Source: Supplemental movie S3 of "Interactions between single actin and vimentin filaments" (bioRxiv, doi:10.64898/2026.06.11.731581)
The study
The authors hold one actin filament and one vimentin intermediate filament in a crossed arrangement, using four optical traps in a microfluidic flow cell, and test whether the two filament types act on each other directly. Only purified proteins are used, with no cells and no crosslinking proteins.

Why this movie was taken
It shows one of two geometries (configuration 2), with actin horizontal and vimentin vertical. Actin (rabbit skeletal muscle, ATTO488-labelled, phalloidin-stabilised) is cyan; recombinant vimentin (ATTO647N-labelled) is red. Each filament is attached by biotin to a pair of streptavidin-coated beads about 4.4-4.8 µm across, seen as round outlines. The vertical pair can be moved up and down at about 0.27 µm/s while confocal images and forces are recorded. The exact buffer for this movie is not stated. Eleven frames, about 2.4 s apart, with the clock running from -2.42 to 21.74 s; what time zero marks is not stated. Scale bar 5 µm.

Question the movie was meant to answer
How do the two filaments behave, in shape and position, when the vertical one is moved relative to the horizontal one?

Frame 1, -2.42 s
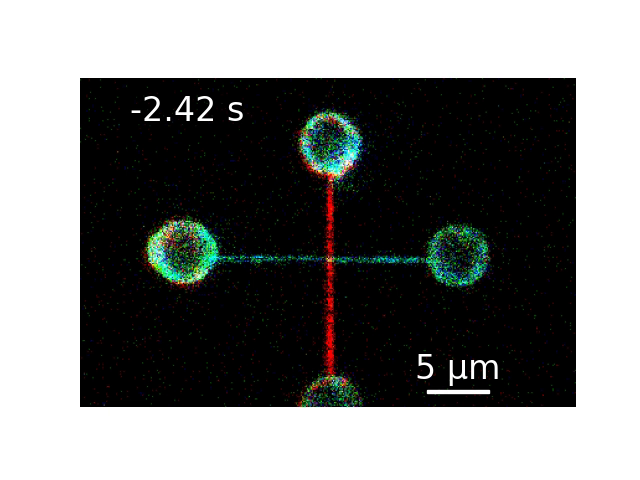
Two cytoskeletal polymers are being tested for direct attraction, with no crosslinker to join them. In cells, actin and vimentin networks interpenetrate and share mechanical load, partly through linkers such as plectin. Here only purified filaments remain, so any force passed between them must come from contact between the proteins themselves. Both surfaces are negatively charged and should repel at long range, but ions in the buffer could screen or bridge those charges, and hydrophobic patches might also bind. If the filaments stick, moving vimentin along its own axis should drag actin into a V at the crossing; if they do not, vimentin should slide past a straight actin filament.

At present the pair looks unloaded at the crossing. Actin runs almost straight for about 17 µm between its beads, with no kink where vimentin crosses near its middle. Vimentin is also straight over about 16 µm. With a persistence length of only a micrometre or two in other work, it would wander visibly if slack, so the traps are probably holding it under some tension. The overlap shows that the filaments cross in projection, but cannot show that they touch or are bound; the shape of actin once vimentin moves will be the more telling evidence.

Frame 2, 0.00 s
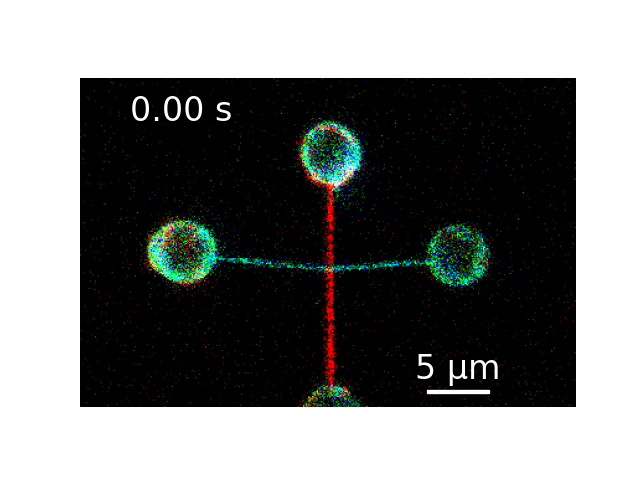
Actin and vimentin now behave as if they are attached where they cross, so vimentin is pulling actin along with it. The vimentin pair has moved about 0.8 µm along the vimentin axis, toward its lower bead, and the crossing has moved by about the same amount. Actin's ends have stayed near their original height at the beads, so the filament is bent into a shallow V with its lowest point at vimentin. This favours sticking over free sliding, with no slip resolvable so far.

The bond is probably many weak contacts, or a few stronger ones, between the protein surfaces; strong friction could look the same over so short a pull. Fluid drag from so thin a filament is a poor explanation for this matched movement. Such a shallow V adds less than 0.1 µm to actin's path, so slight slack or small bead shifts could supply it, and tension may still be low. Vimentin stays straight because the pull runs along its length.

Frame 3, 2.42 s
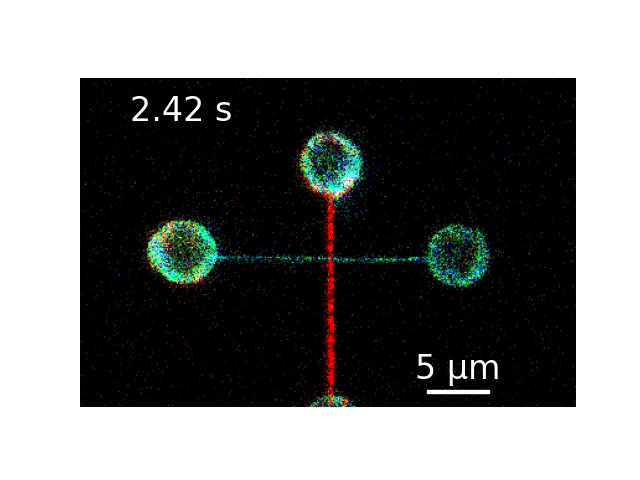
Actin has let go of vimentin, so the attachment was temporary. Vimentin has moved about another 0.8 µm the same way, yet actin has returned to a nearly straight line between its beads instead of deepening its V. The crossing has therefore slipped roughly 1.6 µm along vimentin since the last frame.

This recoil weakens the friction alternative raised earlier, because steady drag at unchanged speed should keep actin bent. A bond that ruptured under load fits better: the growing pull probably sped up the dissociation of weak noncovalent contacts until none held. Rupture followed by relaxation could easily finish within one 2.4 s interval, so its exact moment, and whether it came in one step or several, cannot be seen here.

Both filaments remain intact and anchored, and vimentin's length is unchanged, so the contact between them failed first. Actin looks fainter and patchier, perhaps from bleaching, focus or thermal fluctuation. The filaments still overlap, but without a visible bend there is no sign of rebinding.

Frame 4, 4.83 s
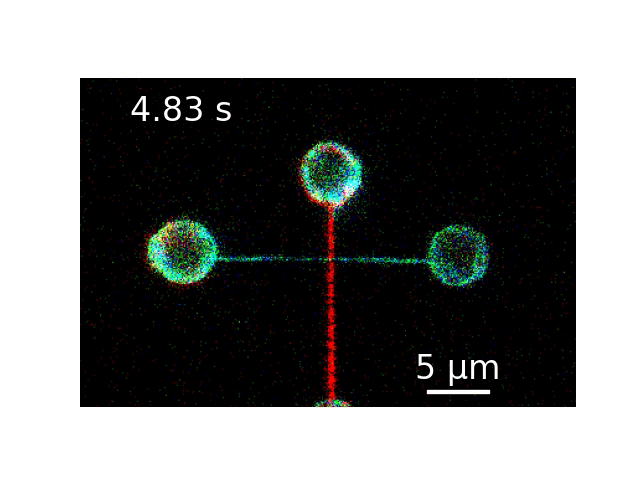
Vimentin now slides past actin without dragging it, so the lost attachment has not visibly re-formed. The upper vimentin bead has moved roughly another 0.8 µm in the same direction, while the crossing has stayed within about 0.1 µm of its previous height and actin still runs nearly straight between its beads. About 0.75 µm of fresh vimentin has therefore passed the crossing with no measurable pull on actin. The lower bead has advanced only about 0.4 µm; if the scan records it last, vimentin has probably just begun to turn back, after the crossing was imaged, rather than shortened.

This further weakens strong, continuous friction as the cause of the earlier V, because the same motion at similar speed now leaves actin unbent. Binding is probably intermittent: the right surface patches must meet and stay together long enough to hold, and most passing contacts may not. Alternatively, the filaments may have separated slightly in depth after the rupture, which this projection cannot show. Very brief or weak contacts could also bend actin too little to see, so the force record would be the more sensitive test.

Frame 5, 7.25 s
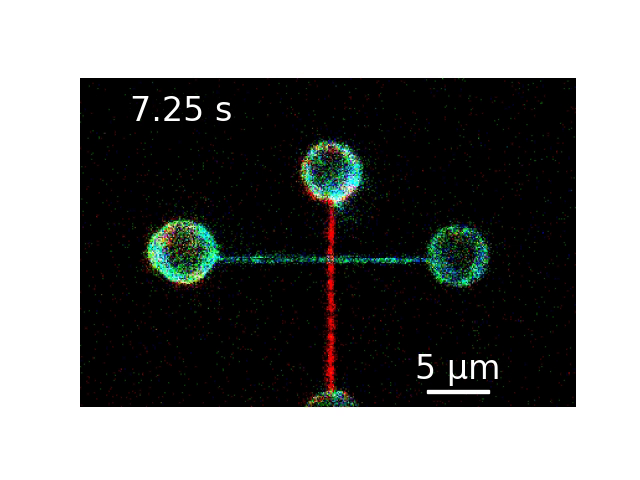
Vimentin is now sliding back along its own axis, and actin again stays where it is. The lower bead has shifted about 0.8 µm toward the crossing, but the upper bead only about 0.15 µm away from it. The scan probably caught the upper bead's outward and return movements in this interval, and mainly the return at the lower bead, so the shorter span is not good evidence that vimentin contracted.

Actin still runs nearly straight, with the crossing unchanged to within about 0.1 µm, so vimentin shows no sign of pulling it the other way. Near the turning point, the same segments should have stayed close for longer, giving binding a better chance, yet no lasting attachment is visible. The net shift of vimentin at the crossing is only about 0.2 µm, though, so a bond formed very recently would barely bend actin.

Actin looks broader, yet its total signal has risen by about 60%, to near its starting level, so bleaching does not explain the earlier dimming and simple defocus does not explain the broadening. A slack filament making larger thermal excursions, now lying more in the focal plane, would fit. A depth gap between the filaments also remains possible. Continued return should show whether they re-engage.

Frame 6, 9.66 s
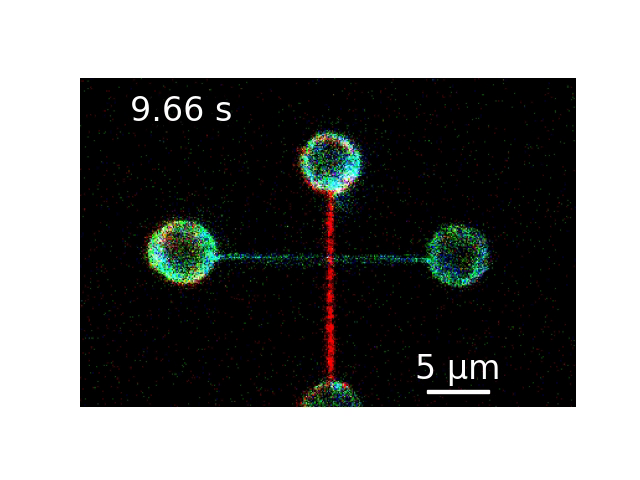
Vimentin keeps sliding back along its axis, and actin still does not follow, so the two show no load-bearing attachment on the return. Both vimentin beads have moved about 0.75-0.8 µm toward the upper side, a pull as long as the one that bent actin into its V. This time actin's crossing has shifted by less than about 0.1 µm and still lies, within that error, on the line between its ends, with no inverted V. This is a firmer test than the turning point, where too little motion had built up to expose a new bond.

The span between the vimentin beads has not shortened further, supporting scan timing rather than contraction. Actin is fainter again and more diffuse near its middle than beside the left bead, as expected if a slack filament fluctuates most away from its anchors and partly leaves the focal plane; bleaching is unlikely, since its signal had just recovered. Infrequent binding or a depth gap would both explain the free passage. The vimentin segment that first held actin is still about 1 µm short of the crossing.

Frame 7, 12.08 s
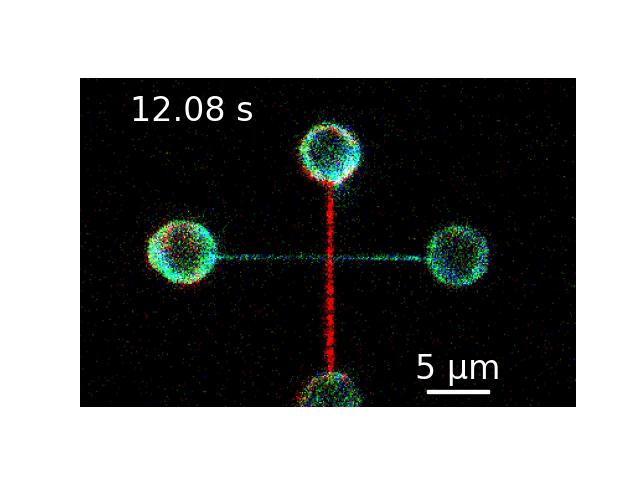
Vimentin continues its return past actin without catching it. Both vimentin beads have moved another 0.7 µm or so toward the upper side, while the crossing has stayed within about 0.1 µm and actin still runs nearly straight between its beads. Over the last two intervals, roughly 1.4 µm of vimentin has passed with no visible drag, so load-bearing contact is probably infrequent, or the filaments are no longer touching in depth.

Actin looks narrower and sharper than before, especially on its right half, but its total signal has not recovered and its left half near vimentin remains dim. Smaller sideways fluctuations would explain the sharpening, while parts of the filament may still lie out of focus; neither shows higher tension by itself. A slight dip in actin just right of vimentin is close to the noise and points against the motion, so it is not evidence of upward pulling.

Adding up the shifts, the vimentin segment that first held actin is now only about 0.35 µm from the crossing.

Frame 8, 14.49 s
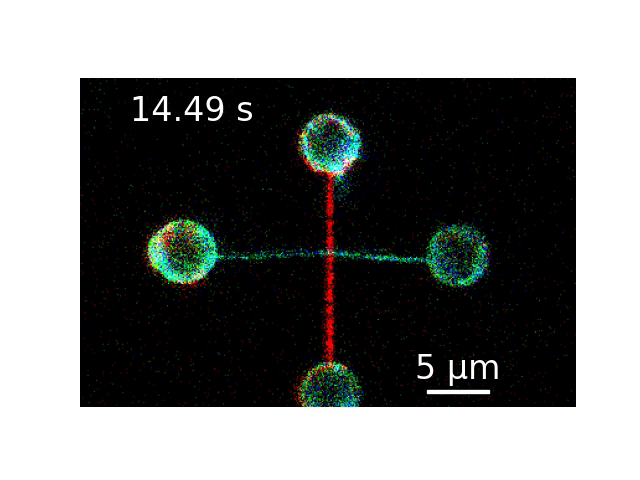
Actin and vimentin have re-engaged, and vimentin is now pulling actin the opposite way. Both vimentin beads have moved another 0.7-0.8 µm toward the upper side, and this time the crossing has risen by about 0.4 µm. Actin's ends have stayed near their beads, so it forms a shallow inverted V about 0.5 µm high, with its high point close to vimentin. Because the bend has reversed with the direction of travel, steady flow or a fixed kink in actin is unlikely, and a lasting depth gap can be dropped.

The crossing lags vimentin by about 0.35 µm, which is just the distance that remained before the vimentin segment that first held actin reached the crossing. The crossing now lies within about 0.1 µm of that segment, as expected if actin slid freely until this patch arrived and then caught on it. A locally sticky site is therefore a real possibility, although chance rebinding here would look the same. Actin's left arm is somewhat rounded, so thermal bending of a slack filament may contribute; continued following would strengthen the case for a bond.

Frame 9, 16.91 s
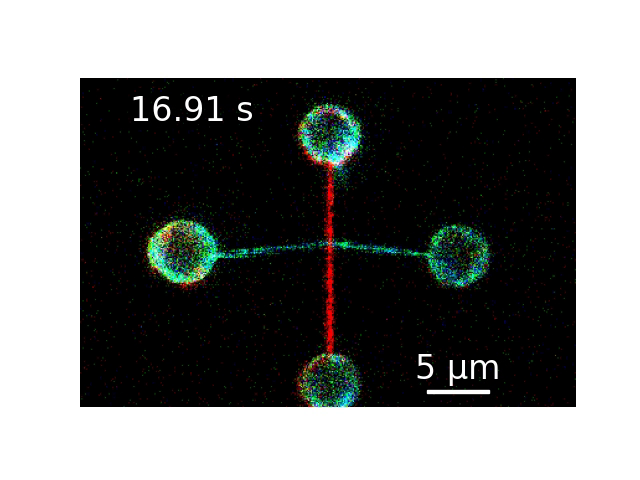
The actin-vimentin contact has held under continued pulling, which supports a true load-bearing bond over chance bending of slack actin. Both vimentin beads have moved about another 0.7 µm toward the upper side, and the crossing has followed by almost the same distance, so there is no resolvable slip. The earlier lag has not grown, which fits a bond formed, or finally caught, partway through the last interval.

Actin is now a clearer inverted V, with two nearly straight arms meeting at vimentin; its left arm has lost its rounded shape. The pull has probably taken up slack and raised tension. Actin's right end also seems to meet its bead slightly higher, perhaps because the bead rotated or the filament swung about its anchor, which would ease some of the load.

Vimentin remains straight and its span unchanged. The crossing has now been carried about 1.1 µm in total, so rising load may soon test this bond as it did the first.

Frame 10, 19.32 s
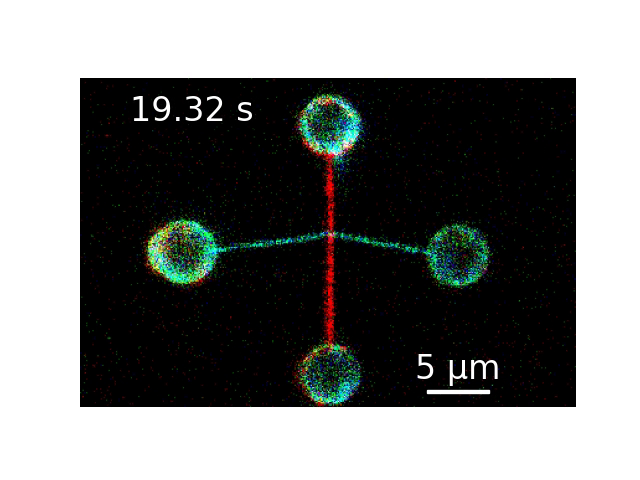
The actin-vimentin bond has survived a further pull and is probably now under its highest load so far. The vimentin beads have moved about 0.7-0.8 µm toward the upper side and the crossing has kept pace, so there is still no resolvable slip. The contact has lasted at least about 4.8 s and carried the crossing roughly 1.9 µm. The first bond let go before 1.6 µm of comparable travel, so bond lifetime or strength seems to vary, although different starting slack would also shift the breaking point.

Actin now forms a sharper inverted V, with straight, narrow arms, as expected if tension is suppressing thermal fluctuations. Both ends have also risen where they meet their beads, by about 0.45 µm on the left and 0.25 µm on the right, probably because the load is rotating the beads or swinging the anchored ends. The V, now about 1.3 µm high, requires only about 0.2 µm more path than a straight filament, so slack, anchor movement and small trap displacements could supply it without stretching actin appreciably. Vimentin stays straight, its span unchanged.

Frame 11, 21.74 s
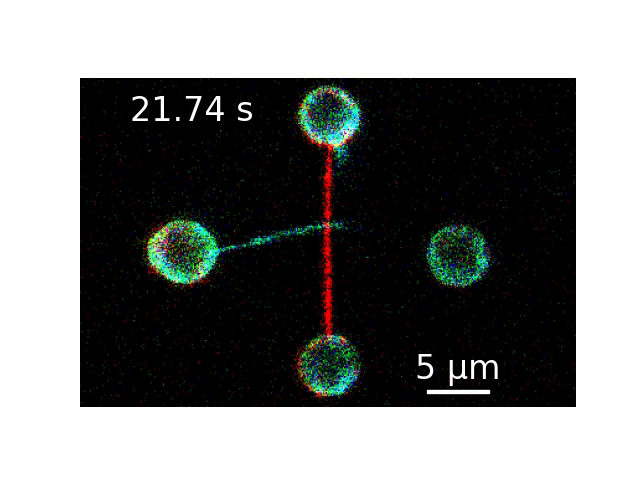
Actin has lost its connection to the right bead, while its left part still appears bound to vimentin. The vimentin beads and the crossing both moved about another 0.7 µm upward, so the contact held with no resolvable slip, now for at least about 7 s. The left arm still slopes up to vimentin in a nearly straight line, as if under tension, although its right side is no longer anchored. Beyond the crossing only about 1-1.5 µm is clear, with a faint trace to perhaps 2.5-3 µm, and no stub shows at the right bead.

Under the rising load, the weak link this time was in actin or its anchor, not the actin-vimentin bond, the reverse of the first encounter. Actin may have snapped, perhaps after photodamage, or released from the bead, leaving a tail that swings out of focus; the fading end cannot separate these. Rupture partway through the scan could also shorten the visible piece. Vimentin remains intact, but it has shifted about 0.2 µm toward the left bead and bows slightly at the crossing, as expected if actin's unbalanced pull acts through a surviving bond. Together, the frames support direct but intermittent binding that can sometimes outlast other links in the chain.

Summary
Two purified filaments, held with no crosslinker, can stick to each other directly but only from time to time. When the moving vimentin is bound, it bends actin into a V; when it is not, it slides past a straight actin. Actin was straight at -2.42 s and was pulled about 0.7 µm along with vimentin by 0.00 s. By 2.42 s it had sprung back, so the contact had failed. From 2.42 to 12.08 s vimentin moved on, reversed (around 4.83 s) and slid back with no visible drag on actin.

By 14.49 s they had re-engaged, and vimentin pulled actin the opposite way. That contact held through 16.91 and 19.32 s, carrying the crossing about 1.9 µm. By 21.74 s actin had lost its right-hand connection, yet its left part still met vimentin and followed it without slip. Weak noncovalent contacts that break sooner or later under load probably explain this, although their chemistry cannot be seen. Vimentin remained intact throughout.

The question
The movie answers this clearly for shape and position, and partly for mechanism. Actin follows vimentin while attached, bending into a shallow V (0.00 s) or, after reversal, a deepening inverted V (14.49-19.32 s, 0.5 to 1.3 µm high). It returns to a straight line after release (2.42 s) and stays straight while vimentin slides by (4.83-12.08 s). Vimentin stays nearly straight because it is pulled along its own axis. At 21.74 s actin's right connection is gone and vimentin bows slightly toward the actin arm that remains. Its apparently shorter span on the return fits scan timing, not contraction.

The opposite bends argue against flow, and the alternation of dragging and sliding argues against steady friction. One pair of filaments cannot give binding rates, and images alone give no forces.

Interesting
1. Both contacts involve the same vimentin site to within about 0.1 µm, 43% of the way from upper to lower bead centre (0.00 s and 14.49-21.74 s), against much the same stretch of actin. On the return about 1.7 µm of vimentin slid by freely, and actin caught just as this site arrived. This could be a sticky defect, or stray streptavidin bridging biotins. In a related vimentin-microtubule study, vimentin carried biotin on up to 20% of its monomers, and the microtubule centre was kept biotin-free to prevent such bridging (PMC8213705); whether actin's middle was biotin-free here is not stated. Confidence is moderate that the site is shared, low for its nature. Repeated passes, shifted crossing points and added free biotin would test it.

2. The second contact outlasted actin or its bead anchor. The presence of surviving contact is fairly certain; which link broke is not, although the authors' legend calls it actin breaking. In their recording of the other geometry (movie S2), slack actin also fades from view and later reappears, so the missing right part need not be gone. With microtubules, added magnesium strengthened bonds to vimentin and the microtubule more often came off its bead (PMC8213705). Light-dose controls, faster imaging and the force trace could separate photodamage, filament rupture and detachment.

3. The second contact survived more travel than the first. It may have had more bonds or strengthened with time, but different slack could also explain this. Confidence is low. Many force-calibrated pulls after controlled waiting times would show whether strength depends on contact time.

